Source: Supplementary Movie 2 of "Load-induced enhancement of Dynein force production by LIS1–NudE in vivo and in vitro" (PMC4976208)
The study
The authors use an optical trap to hold lipid droplets moving along microtubules in COS1 cells (monkey kidney line), and measure the forces made by the motors kinesin and dynein.

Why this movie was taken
The direction of droplet travel can only be assigned to a motor if the microtubule layout is known. Living cells transiently expressed human EB1-GFP (green), which marks microtubule plus ends, and were imaged about 48 h after transfection by TIRF microscopy in a semi-TIRF mode (488 nm). No siRNA treatment is mentioned. Single panel; images were acquired every 2 s, but no clock is printed. Scale bar probably 3 µm (5 µm if it is the dye movie).

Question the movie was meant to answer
Where are the microtubule plus ends in the cell, and how are they oriented relative to the cell centre and edge?

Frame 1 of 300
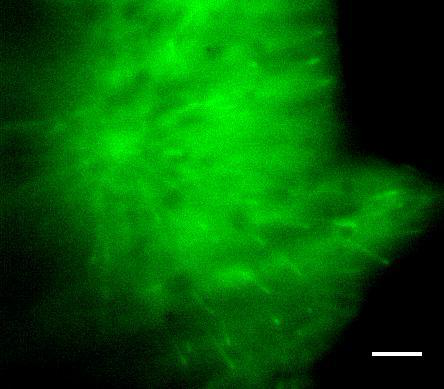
Part of a COS1 cell holds a star-shaped array of growing microtubules, the tracks along which kinesin and dynein haul lipid droplets. In fibroblast-like cells, minus ends are generally anchored near the centrosome or Golgi, while plus ends add GTP-tubulin. EB1 binds the stabilising cap behind each growing end and falls off as the lattice matures, so EB1-GFP marks only ends that are growing, as short comets. Most kinesins walk toward plus ends and dynein toward minus ends, so comet direction will tell which motor is likely to carry a droplet outward or inward.

Deep in the cell, EB1-GFP gathers in a bright patch, about a third brighter than its surroundings, and faint spokes radiate from it on all sides, including the side away from the protrusion. This is probably the centrosome with its array, although thick cytoplasm could add to the patch. Short streaks stand out best in the thinner periphery and the pointed protrusion, many lying along the centre-to-edge axis and some ending close to the membrane. One frame gives alignment, not growth direction. Haze from unbound EB1-GFP hides most comets between. Short, separate streaks favour EB1; the tubulin-dye movie of the same study shows long continuous filaments. A few longer streaks may be lattice faintly decorated by overexpressed EB1.

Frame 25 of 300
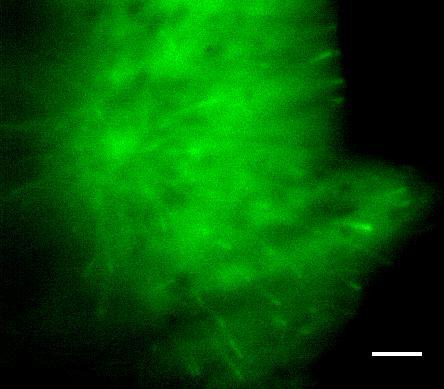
Plus ends advance away from the deep EB1-GFP patch in almost every direction, so the array is already readable as radial with plus ends out. The brightest end in the protrusion moves steadily tipward, keeping its strongest EB1-GFP signal at the leading end and a fading tail behind, as expected if EB1 binds the new cap and leaves the ageing lattice. Streaks along the straight upper margin also reach toward the membrane, a new one appears beside them, and several in the lower lobe creep outward. Interior ends do the same: one close to the patch gains about 0.9 µm, and fainter ends on its far side move 0.5–0.7 µm away from it. Among structures that shift in this interval, outward motion outnumbers inward by roughly six to one.

The pace is unexpected. With 2 s per frame and a 3 µm bar, the main streak covers about 1 µm in 48 s, roughly 0.02 µm/s, whereas in 3T3 fibroblasts ends grow at about 0.35 µm/s (PMC6698575). Growth may be slowed near the cortex, or the real frame interval may be shorter: the study's dye movie carries a clock that runs at about 0.5 s per frame. Slow, persistent streaks at the margin can also resemble adhesions.

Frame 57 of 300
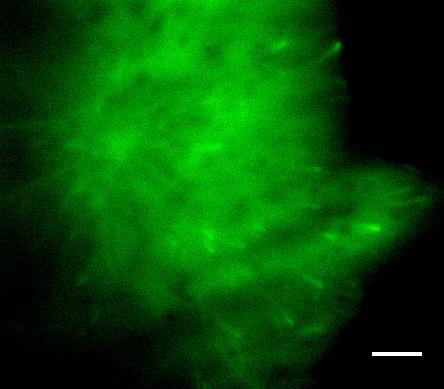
Microtubules keep growing outward here, and their ends now show a cycle of arrival, advance and loss. A streak emerging from the haze into the lower lobe advances tip-first about 1.3 µm toward the edge, a neighbour does much the same, and another nears the protrusion's tip. Along the upper margin, one end reaches the membrane and its EB1-GFP gathers at the tip, while others there fade. Fading fits loss of the EB1-binding cap as growth stalls or switches to shrinkage, though shrinkage itself is invisible with this marker. A fresh streak appears behind the brightest one, which has slowed to about 0.5 µm over the interval.

Outward travel and turnover argue against the adhesions I raised earlier, since adhesions usually stay put or slide inward. On the far side of the deep patch, faint ends also move 0.5–0.7 µm away from it, so the outward polarity is not special to the protrusion and lower lobe. Ends well away from the margin move only about 0.01–0.02 µm/s, so cortical slowing cannot be the whole explanation; the assumed frame interval is now more suspect.

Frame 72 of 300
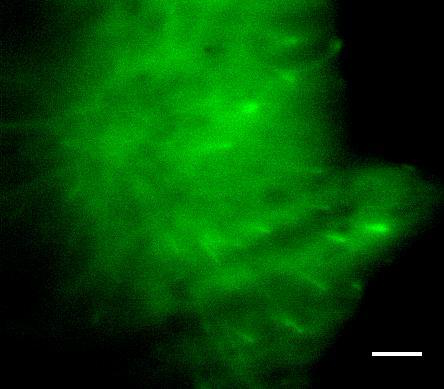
Plus ends between the deep EB1-GFP patch and the margin stand out more clearly and keep the same outward polarity. One mid-cell end advances about 0.6 µm toward the nearer edge, one at the base of the protrusion sharpens and moves about 0.5 µm, and a compact EB1-GFP tip condenses out of the haze, probably a growing end coming into focus. In the lower lobe, two ends gain 0.8–0.9 µm. A droplet moving outward here is therefore probably kinesin-driven, and an inward one dynein-driven.

Arrival at the edge slows growth without ending it at once. The upper-margin end stays at the membrane and loses about a third of its EB1-GFP, yet remains one of the brighter tips and creeps a little along the edge. Ends near the protrusion's tip and the lower lobe's edge fade away. Membrane contact probably slows tubulin addition and shrinks the cap, as in other cells, though leaving the illuminated layer could also cause fading. A small dot at the lower edge stays put, so its identity is uncertain. Advancing ends still move only about 0.01–0.03 µm/s.

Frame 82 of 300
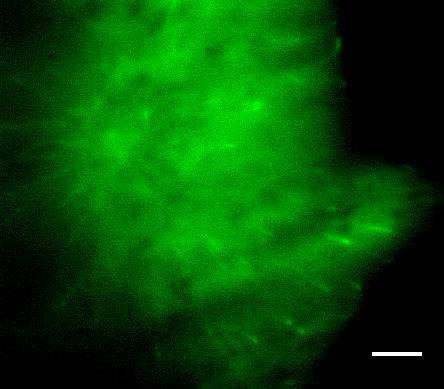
Growth becomes uneven, with neighbouring plus ends pausing, losing EB1 or still advancing. The brightest end in the protrusion nearly stalls, gaining under 0.2 µm in 20 s while its EB1-GFP dims. The end behind it brightens and gains about 0.3 µm, so a shared cause such as tubulin shortage or focus drift is unlikely to explain the stall. Two mid-cell ends creep outward by a similar amount.

In the lower lobe, an end that had been advancing stops short of the membrane and its streak breaks into two spots, perhaps a failing cap at the tip with EB1 left on the lattice or on a second end behind. A neighbour keeps creeping toward the edge, while the end at the upper base of the protrusion nearly disappears. Loss of growth is therefore not confined to the cell edge; these ends may have undergone catastrophe or left the illuminated layer.

The upper-margin spot dims but persists and lengthens along the membrane, possibly an end deflected by it.

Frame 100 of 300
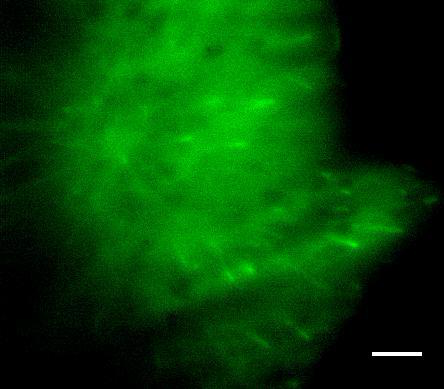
Growth resumes at several plus ends that had seemed to be failing, so those stalls were pauses rather than catastrophes, including in the lower-lobe end that broke into two spots. That end again carries a streak and has gained about 0.3 µm toward the edge. The stalled end in the protrusion also advances about 0.6 µm, though its EB1-GFP stays dimmer, while the end behind it brightens and gains about 0.5 µm. Two mid-cell ends and another in the lower lobe move outward by 0.6–0.8 µm.

New EB1-GFP tips also appear: one mid-cell, a pair at the lower border of the thick interior, and several short ones in the protrusion, including near its tip. They could be rescued or newly nucleated microtubules, or ends growing into the illuminated layer. The upper-margin spot thins to a faint trace along the membrane, and two ends near the lower-lobe edge fade, so turnover continues. Outward polarity holds, and speeds remain near 0.02 µm/s.

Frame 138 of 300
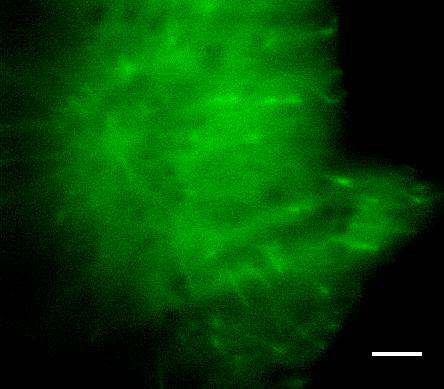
Plus ends complete runs to the cell edge while fresh ones follow, so the outward-pointing array is renewed without changing layout. One mid-cell end advances about 1.5 µm, and an upper-margin end covers about 1.4 µm to reach the membrane. Just below it, another end arrives and its EB1-GFP hooks along the edge, suggesting the microtubule bends there and keeps its cap rather than stopping at once.

The protrusion's leading end stalls near the border, then its signal fades away. Its earlier recovery was therefore temporary, and a pause there may precede catastrophe, although shrinkage is not visible. The end behind it first creeps, then speeds up to about 0.025 µm/s, while another on the protrusion's upper side brightens and gains about 1.5 µm.

At the lower border of the thick interior, the bright pair gives way to thinner streaks, and a new streak points into the lower lobe, where older ends dim near the edge. Ends thus fan toward their nearest margin, strengthening the radial reading.

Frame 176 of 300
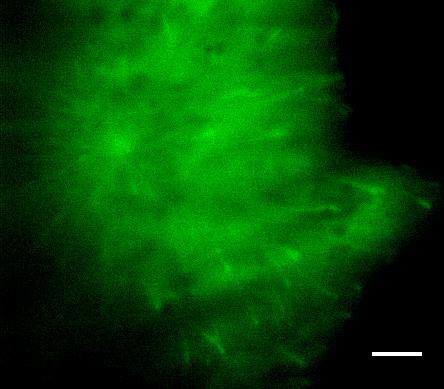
Plus ends keep growing outward across the array, and its hub becomes easier to see. The deep EB1-GFP patch, present since the start with spokes around it, condenses into a tighter, brighter focus late in the interval, rising from about 1.3 to 1.4 times its surroundings. More ends starting there, more EB1 binding at a centrosome, or a focus change could all brighten it. Several faint ends on its far side move 0.6–1.6 µm away from it, so growth leads away from the focus on both sides. That fits a centrosome holding minus ends, and dynein carrying droplets inward toward it.

The end at the protrusion's base advances just over 2 µm, the upper-side end nearly 2 µm and a mid-cell end about 1.4 µm, with few pauses. The first two thin as they go, so comet brightness does not simply track growth.

At the upper margin, one end turns along the membrane and dims, while another bends the opposite way and slides about 1 µm along the edge toward the protrusion, so contact can redirect growth. The protrusion's lower end fades near its border. Fresh tips appear in the lower lobe and along the interior's lower border, widening the outward fan.

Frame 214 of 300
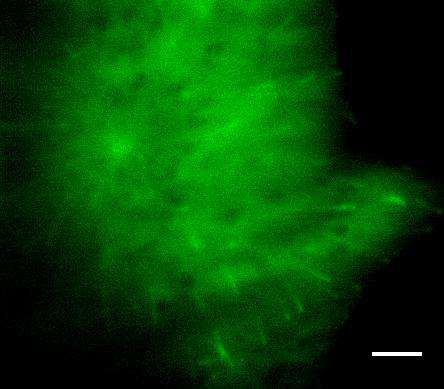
A volley of plus ends leaves the lower border of the thick interior and grows fairly steadily into the thin margin. One advances about 2.3 µm, its neighbour about 1.7 µm, and others about 1 µm, each with a thin EB1-GFP tail behind its tip. These are only 0.01–0.03 µm/s, so the frame timing remains suspect.

The deep focus stays in place while ends move away from it on all sides, including faint ones on its far side that gain 0.6–0.9 µm. A single end growing toward the coverslip would not persist like this, so a centrosome is the best reading. The haze hides where individual microtubules start, so some may arise elsewhere.

In the protrusion, the upper-side end gains about 1.6 µm and its EB1-GFP becomes compact and bright again, while the base end slows to about 1 µm. The end at the very tip dims to a faint trace and one near the lower-lobe edge disappears. The end that bent at the upper margin keeps sliding along the edge toward the protrusion, so a deflected microtubule can go on growing along the cortex. Fresh ends appear behind them, so outward growth continues.

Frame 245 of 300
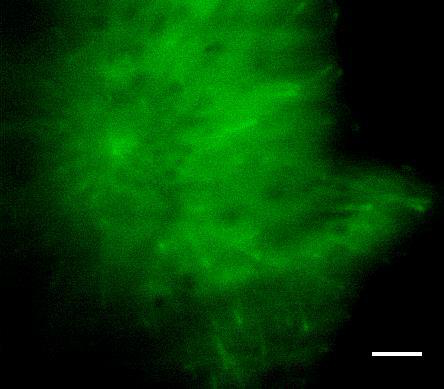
The outgoing volley breaks up as its plus ends meet different fates, so each microtubule seems to keep its own growth state. In the lower lobe, ends advance by about 1 µm or a little more, while others lose EB1-GFP, including one beneath the protrusion that fades well short of the membrane. A long-lived streak near the lobe's edge dims without clear advance, fitting a stalled end or decorated lattice. In the protrusion, the upper-side end draws out into a streak of 1–2 µm, gains just over 1 µm, then slows and shortens at the border. The base end and two mid-cell ends gain about 1 µm. The deep focus persists.

A small dark body that excludes EB1-GFP runs about 3 µm through mid-cell toward the focus, several times faster than the ends grow. It is probably an organelle or droplet, and inward travel toward minus ends would suit dynein, but neither cargo nor motor is identified.

The timing looks stretched. Tracked ends advance for roughly 50–130 frames, 100–260 s at 2 s each, whereas growth runs in 3T3 cells last about 17 s at some 0.35 µm/s (PMC6698575). A shorter real interval would explain both slow growth and long runs, and would also fit streaks this long.

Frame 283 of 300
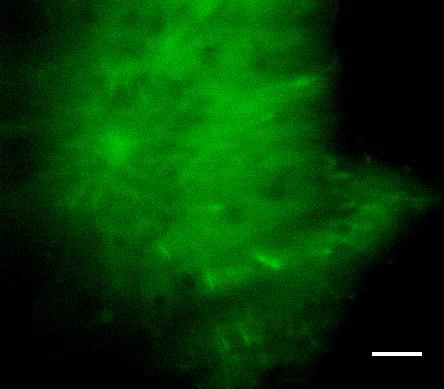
The array keeps renewing itself from behind. The protrusion's runs end while a new set of plus ends emerges from the thick interior's lower border. The brightest of these gains about 0.8 µm early, then slows to roughly 0.01 µm/s over the second half, yet it keeps a strong EB1-GFP streak over 1 µm long. A slowing end should shorten its cap, so EB1 is probably lingering on older lattice there, or several ends are bundled. This weakens my use of streak length as evidence for a shorter frame interval, though run length and speed still point that way.

Two ends to its left along that border gain about 0.7–1 µm, and an upper mid-cell end about 1.3 µm. The protrusion's base end creeps about 0.3 µm, then loses its EB1-GFP short of the tip, and the end at the tip also fades. In the lower lobe, ends advance by about 1 µm while another brightens, moves briefly and disappears. Fresh ends appear on the protrusion's upper side. One arrives there along the cell margin: the end that bent at the upper edge has followed it for about another 2 µm to the protrusion's base.

The deep focus persists, and ends on its far side move 0.5–0.8 µm away from it, so growth is outward there too.

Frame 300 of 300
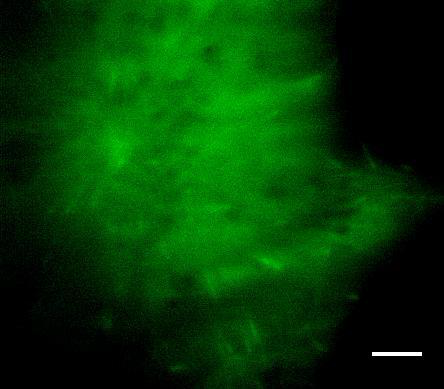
The brightest plus end at the thick interior's lower border has almost stopped, gaining under 0.2 µm, yet it keeps a long EB1-GFP streak that dims only modestly. This strengthens the case for EB1 lingering on older lattice or a bundle, since a lone stalled end would be expected to lose its cap. Its neighbour creeps outward by about 0.4 µm as its streak blurs, while the end farther along that border and the one at the protrusion's base fade.

Growth continues elsewhere. In the lower lobe a new end appears beside an older streak and gains about 0.6 µm. The end that followed the upper margin, beyond the easily seen edge and so probably in a very thin border of the cell, now grows about 0.7 µm into the protrusion's upper base. Its path is along the edge rather than outward. Two spots at the lobe's edge brighten without travelling, so they could be paused ends or adhesions.

The deep focus persists. Overall, more than nine in ten of the ends that travel clearly move away from it, on both sides of the cell, so outward droplets are probably kinesin-driven and inward ones dynein-driven. Tracks along the margin are the exception, and absolute growth speed remains uncertain.

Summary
In this COS1 cell, microtubules form a radial array around a deep EB1-GFP focus, and EB1-GFP marks their growing plus ends as short streaks. The focus and its spokes are present from frame 1, and plus ends advance away from it in the protrusion, the lower lobe, mid-cell and the far side within the first 48 s. Neighbouring ends behave independently: around 162 s several stall or dim, and by 198 s some have resumed growth. By 274 s, ends reach the upper membrane and one hooks along it; an end then follows that margin until it enters the protrusion's base by 598 s. The focus brightens from about 330 s. By 426 s, a group has left the lower border of the thick interior, then splits into advancing and fading ends by 488 s. Near 440–480 s, a dark body excluding EB1-GFP runs inward. New ends keep replacing lost ones, so individual microtubules turn over while the layout persists. EB1-GFP loss fits stalling or catastrophe, but shrinkage is not visible. Apparent growth, mostly 0.01–0.02 µm/s with the fastest near 0.03, is far slower than the roughly 0.35 µm/s measured in 3T3 cells (PMC6698575), and runs are far longer. The study's tubulin-dye movie carries a clock at about 0.5 s per frame, so the 2 s interval, and all these times, remain doubtful.

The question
The movie largely answers it. Of the ends that travel clearly, more than nine in ten (127 of 137 tracked) move away from the deep focus, on both sides of the cell and within the interior as well as the periphery; this is displacement, not just alignment. Some turn along the membrane (frames 138–300), so polarity there is not strictly radial. The focus is probably a centrosome holding minus ends. Outward droplets are therefore probably kinesin-driven and inward ones dynein-driven. EB1 does not report non-growing microtubules, no identified droplets are shown, and haze hides where many microtubules start, so individual tracks could differ. Polarity does not depend on the uncertain timing.

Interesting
First, the deep focus stays in one place throughout and sharpens after about frame 165, from about 1.3 to 1.5 times its surroundings. It is probably a centrosome, since ends leave it on all sides (good confidence); the brightening could be new nucleation or a focus change (low confidence). Co-label pericentrin or γ-tubulin, and track regrowth after nocodazole washout.

Second, one end bends at the upper membrane and follows the margin for several micrometres into the protrusion. Cortical contact may guide growth as well as end it, perhaps through capture proteins such as CLASPs (good confidence in the path, low in the mechanism). A droplet on such a track would move along the edge, neither in nor out. Image EB1 with a membrane and a tubulin marker, then deplete CLASPs.

Third, the bright end at the interior's lower border nearly stops between frames 283 and 300 but keeps a long EB1-GFP streak. Overexpressed EB1 may linger on older lattice, or several ends may be bundled; an adhesion is less likely because it advanced earlier (moderate confidence). Compare endogenously tagged EB1, add tubulin and paxillin markers, and image with verified timestamps.

